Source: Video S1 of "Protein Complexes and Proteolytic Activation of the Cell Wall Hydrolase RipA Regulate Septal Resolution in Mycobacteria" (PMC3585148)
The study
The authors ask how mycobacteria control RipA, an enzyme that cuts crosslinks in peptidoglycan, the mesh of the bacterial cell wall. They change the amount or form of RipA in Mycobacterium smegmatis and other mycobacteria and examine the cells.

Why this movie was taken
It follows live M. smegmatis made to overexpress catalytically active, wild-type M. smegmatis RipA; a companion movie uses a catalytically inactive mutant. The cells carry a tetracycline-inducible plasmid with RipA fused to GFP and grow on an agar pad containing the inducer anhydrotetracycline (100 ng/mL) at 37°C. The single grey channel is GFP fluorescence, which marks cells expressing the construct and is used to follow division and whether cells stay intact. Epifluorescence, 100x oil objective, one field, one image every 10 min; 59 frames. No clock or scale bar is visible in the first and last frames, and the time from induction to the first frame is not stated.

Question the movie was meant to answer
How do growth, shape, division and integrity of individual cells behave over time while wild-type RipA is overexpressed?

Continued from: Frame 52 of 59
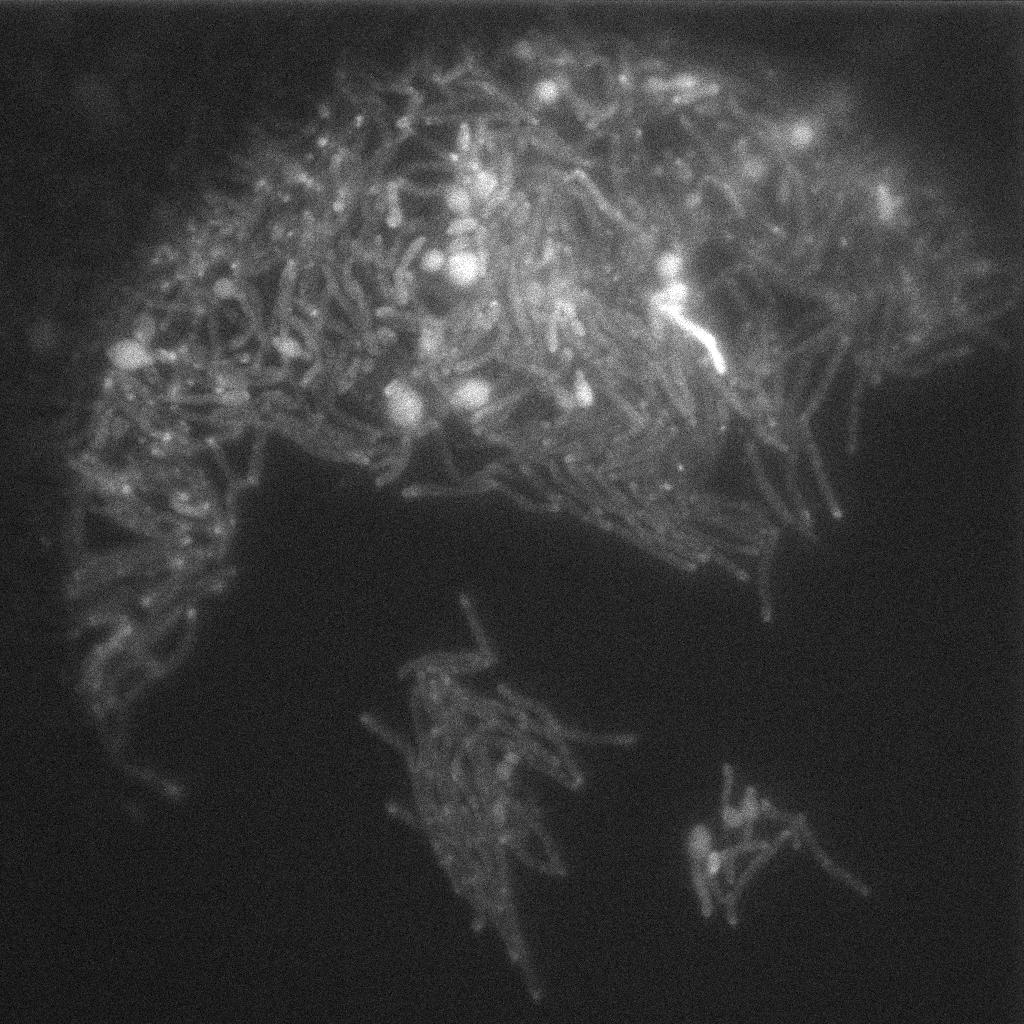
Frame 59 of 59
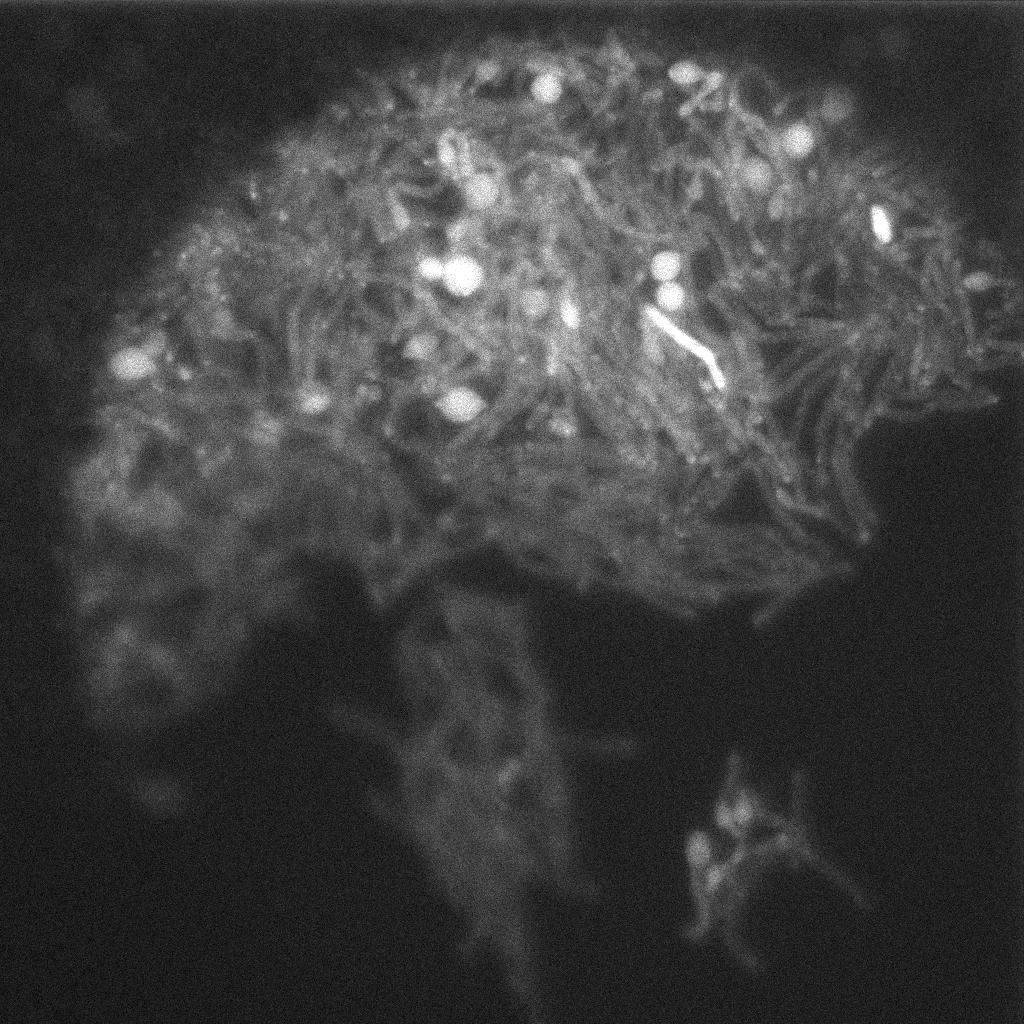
The surplus RipA continues to kill deformed cells, probably by weakening walls until turgor breaks them. One of a pair of round bodies in the upper cluster is lost early. The large round cell near the cluster's lower side, the swollen neighbour that outlived the edge cell, keeps its shape and signal for an hour and then vanishes in the last 10 minutes. It had stayed intact in swollen form for about seven and a half hours. The surviving daughter of the V-shaped pair collapses to a remnant in the same step, over an hour after its sister. The lemon-shaped cell between them stays bright, so probable lysis explains the losses better than focus. Its pointed ends beside a bulged middle suggest that its poles resist better than its side wall.

A short cell near the cluster's centre brightens into a compact spindle, perhaps newly deforming, though refocusing contributes. The two bodies beside the bright bent rod stay round, and the rod itself barely lengthens.

Other rods still push the cluster's margin outward until it almost meets the neighbouring group, despite defocus below. Overexpression thus yields mixed fates over these hours: continued proliferation, apparent arrest, or loss of shape that can end in delayed lysis.

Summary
Mycobacteria are held in shape by crosslinked peptidoglycan, which RipA must cut at septa without weakening the side wall. Here, surplus active RipA leaves many cells dividing but probably weakens the walls of others. At the start most visible cells are slender rods with RipA-GFP at tips and in spots. By 80 min they have lengthened and daughters are probably parting, but one stubby bright cell has already vanished within 10 min, probably the first lysis. A second loss follows at 90 min. By 120 min some cells are ovals or spindles, and cells drifting into view are already rounded. A swollen spindle is lost at about 130 min, and single cells keep disappearing abruptly from then on: near 160, 250 and 350 min, between 400 and 430 min, when a rounded edge cell shrinks and disappears, and near 490, 510 and 580 min. Other swollen cells persist for hours between these losses. The likely sequence is excess cutting, widening under turgor, then rupture at a weak point. Meanwhile slender rods multiply, and the large cluster merges with its side group and almost reaches a third by 580 min.

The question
The movie answers this partly. Growth and division continue in many cells, while others lose rod shape (clear by frame 13), and some probably lyse (from frame 9 onward; clearest are frames 13–14, 25–26, 35–36, 40–44 and 58–59). Some survive swollen for hours first; the cell lost at frame 26 was only slightly thickened. One bright rod barely lengthens from frame 29 to 59, suggesting arrest. Lysis is inferred from abrupt GFP loss beside neighbours that stay bright, with group fluorescence falling 12–23% in the four isolated-group losses measured, but without a membrane or viability marker. Drift, defocus and crowding prevent counting fates or following whole lineages. In the inactive-mutant companion, cells stay mostly slender and in chains. Single compartments there also bulge locally and lose GFP, so lysis alone does not require RipA's cutting activity. Rounding into spheres appears only with the active enzyme, which supports a role for cutting, from one field each.

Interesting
Swollen cells often retain GFP for hours; the edge cell's neighbour stays swollen and bright from frame 13 to 58, then vanishes within 10 min. The membrane and remaining wall may form a metastable envelope. I am fairly sure of the persistence, less of the mechanism. In *M. smegmatis* lacking L,D-transpeptidase crosslinks, high osmolarity prevents similar blebs [PMC6231781]; the same shift with a membrane-integrity dye would test it here.

The bright bent rod keeps its width while dimmer cells round up, so total fusion signal does not predict damage. RipA is thought to need proteolytic activation [PMC6628586], so its RipA may be unexported or unprocessed, or the cell may have stopped growing and thereby escaped. Swollen cells look filled rather than outlined, so much of the signal may be inside the cell. The mismatch is clear, the cause speculative. Measure exported, processed RipA, and label new wall with fluorescent D-amino acids.

Swelling seems to spare the poles at first, and sisters can differ: the spindle at frame 13 keeps a narrow tip, the lemon-shaped cell (frames 44–59) keeps pointed ends, and two sisters fail 70 min apart. In the crosslink-deficient mutant, blebs form at the oldest wall, away from the poles, and in the daughter that inherits it [PMC6231781]. Wall age may likewise decide where and which cells yield here. I am moderately sure of the shapes, from few cells. Pulse-labelled wall and atomic force microscopy could test it.

